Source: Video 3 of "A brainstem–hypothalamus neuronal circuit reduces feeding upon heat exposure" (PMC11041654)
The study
The authors ask how acute heat affects feeding in mice, and whether tanycytes, cells lining the third ventricle of the hypothalamus, respond to neuronal input.

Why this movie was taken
It is the drug condition paired with Video 2, which was filmed before the drug. An acute coronal hypothalamic slice (250 µm) from an adult male Rax-CreERT2::PC-G5-tdTomato mouse, in which tamoxifen makes tanycytes express the calcium indicator GCaMP5g, is superfused with 20 µM NBQX, an AMPA receptor antagonist. A patch-clamped neuron near the ventricle wall, the same one as before the drug, is made to fire by injected current. Single panel: GCaMP5g fluorescence in a false-colour intensity scale (warmer means brighter; brighter when calcium rises), 40× water-immersion objective. No labels, clock or scale bar are printed. The caption gives 50 fps, probably playback speed; the related figure gives 300 ms between frames. The frame of stimulation is not marked, and the structures are not labelled.

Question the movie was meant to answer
With NBQX present, does the calcium signal in tanycytes change when the nearby neuron is stimulated, and if so, when and where?

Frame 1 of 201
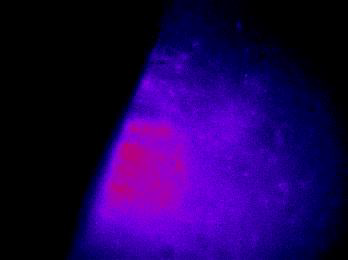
Tanycytes are ependymal glia whose cell bodies line the third ventricle, with apical faces touching cerebrospinal fluid and a long basal process running into the hypothalamus among neurons and vessels. That position lets them sense both fluid and neural signals. In other work, ATP raises tanycyte calcium through P2Y1 receptors, and gap-junction coupling and released ATP probably coordinate neighbours (PMC3605593); some tanycytes also carry ionotropic glutamate receptor subunits (PMC6603095). Here a patched neuron near the wall will be made to fire while NBQX blocks AMPA receptors. A lost response, compared with the pre-drug movie, would point to AMPA-receptor transmission, whether directly onto tanycytes or via intervening neurons; a remaining one would point to another route.

At this moment the tissue gives a baseline to compare against. The straight, sharp border is most likely the ventricular wall, with the dark lumen beyond it. GCaMP5g is brightest in a group of probable tanycyte bodies against that wall and fades into the parenchyma, where processes and out-of-focus cells probably contribute. Compression blurs the cell outlines. One frame cannot separate resting calcium from reporter expression or density, so the bright group is not evidence of activation; the same group is bright in the pre-drug movie, so NBQX did not create it. The neuron cannot be identified, and stimulation timing is unmarked.

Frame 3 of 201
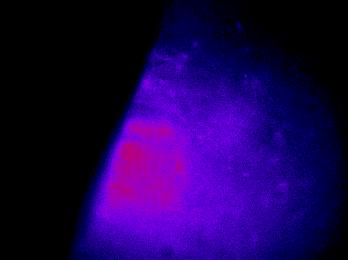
The tanycytes show no calcium response over this interval, about 0.6 s if frames are 300 ms apart. The same probable cell bodies along the ventricular wall remain the brightest. The whole tissue, wall and parenchyma together, dims by about 2 to 3%, and so shared a change is more likely early bleaching of GCaMP5g than calcium leaving particular cells; the pre-drug movie opens with a similar decline. Small differences inside the bright group follow the blocky compression pattern, so they should not be read as calcium moving within or between cells.

Within that decline, the lack of any local change probably means that calcium entry and release are balanced by pumping out of the cytosol and back into stores. It says nothing yet about NBQX: the neuron may not have fired, and glial calcium rises in other preparations often take seconds to develop. The persistence of the pattern does suggest that the bright group is a standing feature, from reporter expression, cell density or resting calcium, rather than a brief transient caught at the start.

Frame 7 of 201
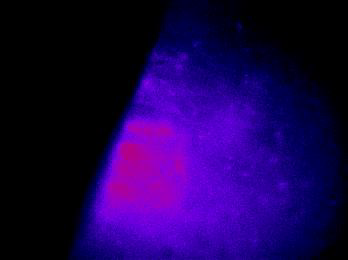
The tanycytes show no calcium response over roughly another 1.2 s at 300 ms per frame. The bright group of probable cell bodies along the ventricular wall keeps its pattern while losing about another 2% of its fluorescence, together with all the surrounding tissue, so the decline still looks like bleaching rather than a fall in calcium. Nothing spreads from the group to neighbouring cells along the wall or into the parenchyma, where the small bright spots, possibly tanycyte processes or other labelled structures, stay in place.

About 1.8 s without a local event makes a useful, if sloping, baseline. In these cells under NBQX, no spontaneous transient or wave large enough to see here has appeared, so a later rise against the slope would be easier to recognise. The quiet cannot yet be credited to AMPA-receptor block, because the current injection may still be to come.

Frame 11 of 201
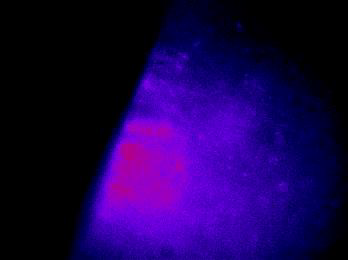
The tanycytes still show no calcium response about 3 s into the recording if frames are 300 ms apart. The probable cell bodies along the ventricular wall keep the same bright spots. Their edges fade because the whole tissue has lost about another 2% of its fluorescence, in parenchyma as well as wall, so the fading probably reports bleaching and not calcium being cleared from particular cells. No part of the wall or parenchyma rises, so no signal is visibly spreading from cell to cell or along basal processes.

The longer quiet period makes frequent, large spontaneous transients less likely in these cells, though small or local events in thin processes could be lost in the out-of-focus haze and compression. Because the stimulus time is unknown, this may still be baseline, and it neither supports nor weakens a role for AMPA receptors.

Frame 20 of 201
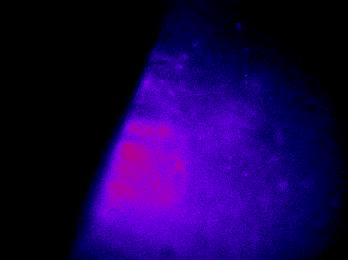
The tanycytes show no calcium response for roughly another 2.7 s, to about 5.7 s into the recording at 300 ms per frame. The probable cell bodies along the ventricular wall keep the same brightness relative to one another, and neither the adjoining wall nor the parenchyma shows a rise or a spreading front. The shared dimming continues but slows: the bright group is now about 8% below its starting level and the parenchyma somewhat more, as expected if a readily bleached fraction of fluorescence is running out.

The quiet now outlasts the first seconds in which many glial calcium responses begin in other preparations. If the neuron had already fired early in the recording, any fast, large response in these cells would probably be visible by now. Without the stimulus time, though, this could equally be baseline before the current injection, so it still cannot be read as an effect of NBQX.

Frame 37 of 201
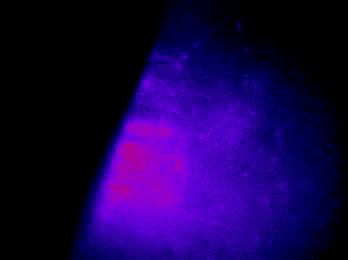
The tanycytes show no calcium response for roughly another 5.1 s, to about 10.8 s into the recording at 300 ms per frame. The probable cell bodies on the ventricular wall keep the same bright patches in the same order of brightness, dimming only by about another 2% with the rest of the tissue, and no neighbouring cell along the wall is recruited. In the pre-drug movie, a labelled cell body set back from the wall, with a process pointing toward it, reached its brightest at about this time; here the corresponding tissue stays flat.

This stretch covers several seconds, long enough to reveal a slowly building rise of the kind that release from internal stores often produces in other glia, and none appears. If the neuron was driven at the same time as before the drug, the flat signal fits a response that needs AMPA receptors. If it has not yet fired, the cells simply have no local activity to report, and the effect of NBQX is still untested.

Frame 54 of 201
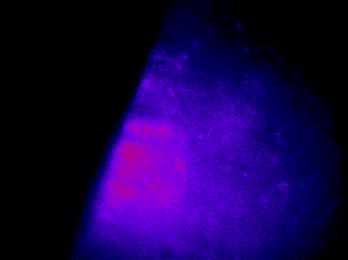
The tanycytes show no calcium response for roughly another 5.1 s, to about 15.9 s into the recording at 300 ms per frame. The probable cell bodies along the ventricular wall keep the same bright patches, with no sustained rise and no spread to neighbouring cells or into the parenchyma. Small spots deep in the parenchyma, possibly processes, sharpen and blur in place, so a fainter spot should not be read as falling calcium.

The shared decline has nearly run out: the cells lose only about another 1.5%, leaving the bright group roughly 11% below its starting level. That shape suits bleaching, and it is too gradual to hide a large response. A small rise confined to fine processes could still be missed. With the stimulus time unmarked, this remains either continued baseline or a lack of large response after firing, and it does not yet test whether AMPA receptors are needed.

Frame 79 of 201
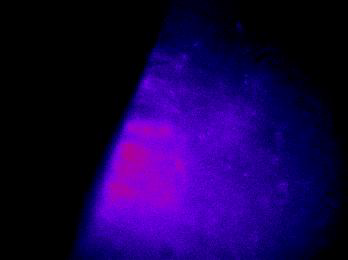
The tanycytes remain at resting calcium for about another 7.5 s, to roughly 23.4 s into the recording at 300 ms per frame. The probable cell bodies along the ventricular wall keep their bright patches, and any softening within the group is no larger than compression flicker. The faint structures deep in the parenchyma, possibly processes or other labelled cells, also stay in place without a sustained rise, so no signal is visibly travelling between the wall and the deeper tissue.

Even the brightest cells sit well below the warm end of the intensity scale, so display saturation is unlikely to be hiding a rise. That strengthens the reading that these cells have had no large calcium response so far, although a small one in fine processes could still be missed. NBQX might be preventing a response, but the neuron may not yet have fired, so the cause of the quiet remains open.

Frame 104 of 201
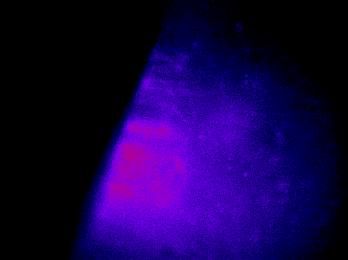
The tanycytes remain at resting calcium for about another 7.5 s, to roughly 30.9 s into the recording at 300 ms per frame. The probable cell bodies along the ventricular wall keep the same bright patches, and the dim parenchymal glow and its small spots fluctuate without a sustained rise or a spreading front.

The recording is now about half over, so an early stimulus with a large delayed response looks increasingly unlikely in these cells. The neuron's firing would not show directly, because the reporter is targeted to tanycytes. NBQX should not stop spikes driven by injected current, nor the transmitter release they cause. If this neuron releases glutamate, NMDA and metabotropic receptors could still be reached, as could purinergic receptors if ATP is released. If the neuron has already fired, the quiet means none of these routes produced a large signal here; if not, the test is still to come.

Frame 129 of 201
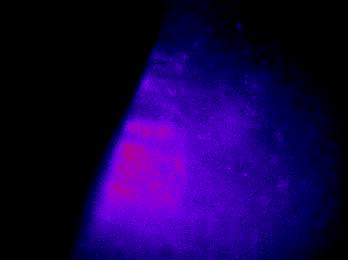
The tanycytes stay at resting calcium for about another 7.5 s, to roughly 38.4 s into the recording at 300 ms per frame. The probable cell bodies along the ventricular wall keep the same bright patches. The small structures deep in the parenchyma, possibly processes or other labelled cells, sharpen and blur in place without a sustained rise, so no signal is seen starting in deep tissue and moving toward the wall, or the reverse.

The absence of a slow upward creep also suggests that the cells are not being progressively overloaded with calcium, as damaged cells often are, although it does not prove that they can still respond. NBQX would block any AMPA receptors on tanycytes and also excitation relayed through other neurons, so even a clear loss of response could not by itself separate these two sites. With the stimulus still unmarked, the quiet fits such a block but does not demonstrate it.

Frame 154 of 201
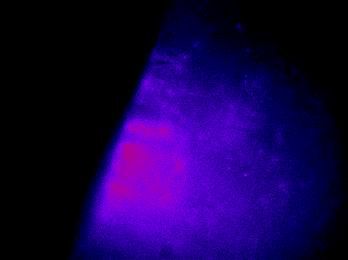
The tanycytes show no local calcium response for about another 7.5 s, to roughly 45.9 s into the recording at 300 ms per frame. The probable cell bodies along the ventricular wall keep the same bright patches. All of the tissue brightens by about 1%, wall and parenchyma alike, which is more likely a small change in light or focus than calcium rising in every cell at once. Nothing spreads toward the wall from deeper tissue.

About 14 s of recording remains, and nothing in the frames shows whether the current injection has been given. If it has, the quiet would fit a tanycyte response that depends on AMPA receptors, pending comparison with the pre-drug movie. Quiet GCaMP5g does not mean that the cells receive no input. The indicator reports small rises near resting calcium poorly, and glutamate uptake or a modest depolarization could occur without a calcium signal large enough to see here.

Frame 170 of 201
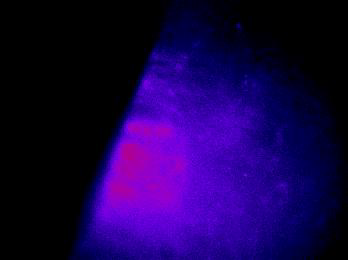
The tanycytes show no local calcium response for about another 4.8 s, to roughly 50.7 s into the recording at 300 ms per frame. The whole tissue brightens slowly by about 2%, equally in the probable cell bodies along the wall and in the parenchyma, with no front and no starting point. A calcium wave would recruit cells in order, so light or focus is the likelier cause. A small patch within the group looks slightly more distinct at the end, but similar detail comes and goes with the compression.

If the neuron has already fired, the absence of a local response fits a loss of glutamate signalling to these cells, but it would not single out AMPA receptors completely. In cerebellar slices, 10 µM NBQX also abolished an effect of kainate receptors (PMC6747159). A failure of this neuron to release enough transmitter, or weak contact with the tanycytes in focus, could look the same, which is why the pre-drug response of the same neuron matters.

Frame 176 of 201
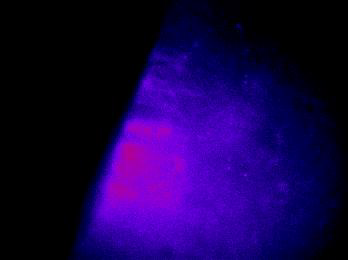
A thin process in the parenchyma brightens locally during this 1.8 s, beginning at about 51.3 s and peaking near 52.2 s at 300 ms per frame, and probably reports a small calcium rise. It is a short oblique streak set back from the wall, about 5 to 7% brighter than the tissue around it. It lies where, before NBQX, a labelled cell's process pointing toward the wall brightened about three times as strongly. The site of that cell's body, which responded most before the drug, stays flat, as do the probable tanycyte bodies along the wall, apart from a shared dimming of about 2% by the end.

The place and time course suit a weak remnant of the earlier response, through receptors that NBQX spares or through incomplete block. A spontaneous event in the process would look the same, because the stimulus time is unmarked. The cell is probably a tanycyte or another recombined glial cell, but its identity is not shown. A slight focus change is a weaker explanation, since the streak appears before the shared dimming begins.

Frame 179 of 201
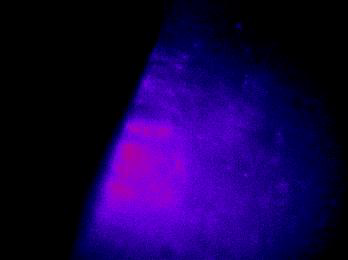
The thin process loses part of its extra brightness over these 0.9 s, to about 53.4 s at 300 ms per frame, though it still stands slightly above the tissue around it. Such a fall within about a second of the peak suits a brief calcium rise being pumped out or back into stores. Its signal does not visibly travel to the wall or to the site of the cell body that responded before NBQX.

The rest of the tissue dims together by about 3%, in the wall group and the parenchyma alike. Many cells with different starting brightness would be unlikely to clear calcium in step so quickly, so a change in light or focus is the likelier cause, and it makes the end of the small event harder to time. In other work, AMPA receptors open within milliseconds, while GCaMP5g takes longer to report the resulting calcium, so frames 300 ms apart cannot tell a directly gated rise from one relayed or released from stores.

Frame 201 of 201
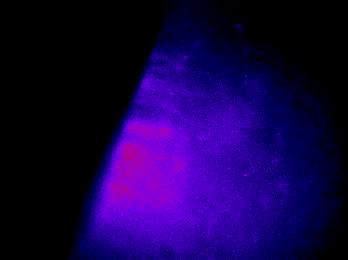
The thin process returns to its earlier level over the last 6.6 s, with a faint excess lasting until about 57.5 s at 300 ms per frame, and the other cells end without a local response at about 60 s. The whole tissue dims slightly more until about 54 s and then recovers by about 2% within a second or two, wall and parenchyma together, so this swing probably does not report calcium.

As far as these frames can answer the question, NBQX leaves at most a small, brief signal in one process. The cell body that lit strongly in the pre-drug movie shows no rise here, which supports AMPA-receptor transmission, directly onto the cell or relayed by other neurons, if the neuron fired as described. The quiet wall group says less, because it did not respond clearly before the drug either. Run-down of the neuron or slice could look similar, so drug washout or a response to another agonist would be a useful control.

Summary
Tanycytes line the third ventricle and send basal processes into the hypothalamus, where they could receive neuronal signals. Transmitter reaching them could raise calcium through ionotropic channels or internal stores, and GCaMP5g would report the rise. Here NBQX blocks AMPA receptors, which should remove fast glutamate input to tanycytes, or to neurons relaying it, while leaving spikes driven by injected current intact.

Over about 60 s (201 frames at 300 ms), the tanycytes showed no large calcium response. Probable cell bodies in one group along the wall stayed brightest from start to end, and no wave spread between them. The one local event was small: a thin process in the parenchyma brightened about 5 to 7% above its surroundings from about 51.3 s, peaked near 52.2 s and faded over a few seconds. The whole tissue also dimmed, by about 11% in the bright group over the first 16 s, as in the pre-drug movie, which suits bleaching. A shared rise of about 2% and fall of about 6% between roughly 48 and 54 s probably came from light or focus.

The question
The movie answers partly. Before NBQX, a labelled cell set back from the wall nearly doubled its brightness, peaking at about 10.8 s, along with a process pointing toward the wall. With NBQX, the site of that cell body shows no rise at any time. Its process probably gives the small event at 51 to 53 s, about a third as large as before. This fits a response that depends largely on AMPA receptors, direct or relayed, perhaps with a weak remnant.

Neither neuronal firing nor its timing is visible, so the small event may be evoked or spontaneous. The wall group did not respond clearly before the drug, so its quiet is weak evidence. Run-down or a kainate-receptor effect cannot be excluded, and other small signals in fine processes could be missed.

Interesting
1. The brightest tanycyte group has a fairly abrupt boundary, present before the drug too. It could reflect patchy recombination, denser cells or higher resting calcium. The boundary is clear, but its cause is uncertain. The GCaMP5g/tdTomato ratio would correct for expression, and calcium-free solution with ionophore would test resting calcium.

2. A process signals briefly while its probable cell body stays quiet. Receptors spared by NBQX, incomplete block or spontaneous activity could each explain this. I am fairly confident of the local brightening, less so that it is calcium, and not that it was evoked. Repeated stimuli with the injection time marked, then added NMDA, metabotropic and purinergic blockers, would separate these.

3. Several small spots deep in the parenchyma stay in place. They could be basal processes, endfeet on vessels or other recombined cells. Their persistence is moderately certain, their identity unknown. Staining the slice afterwards for vimentin, vessel and neuronal markers, with tdTomato tracing to the wall, would identify them.

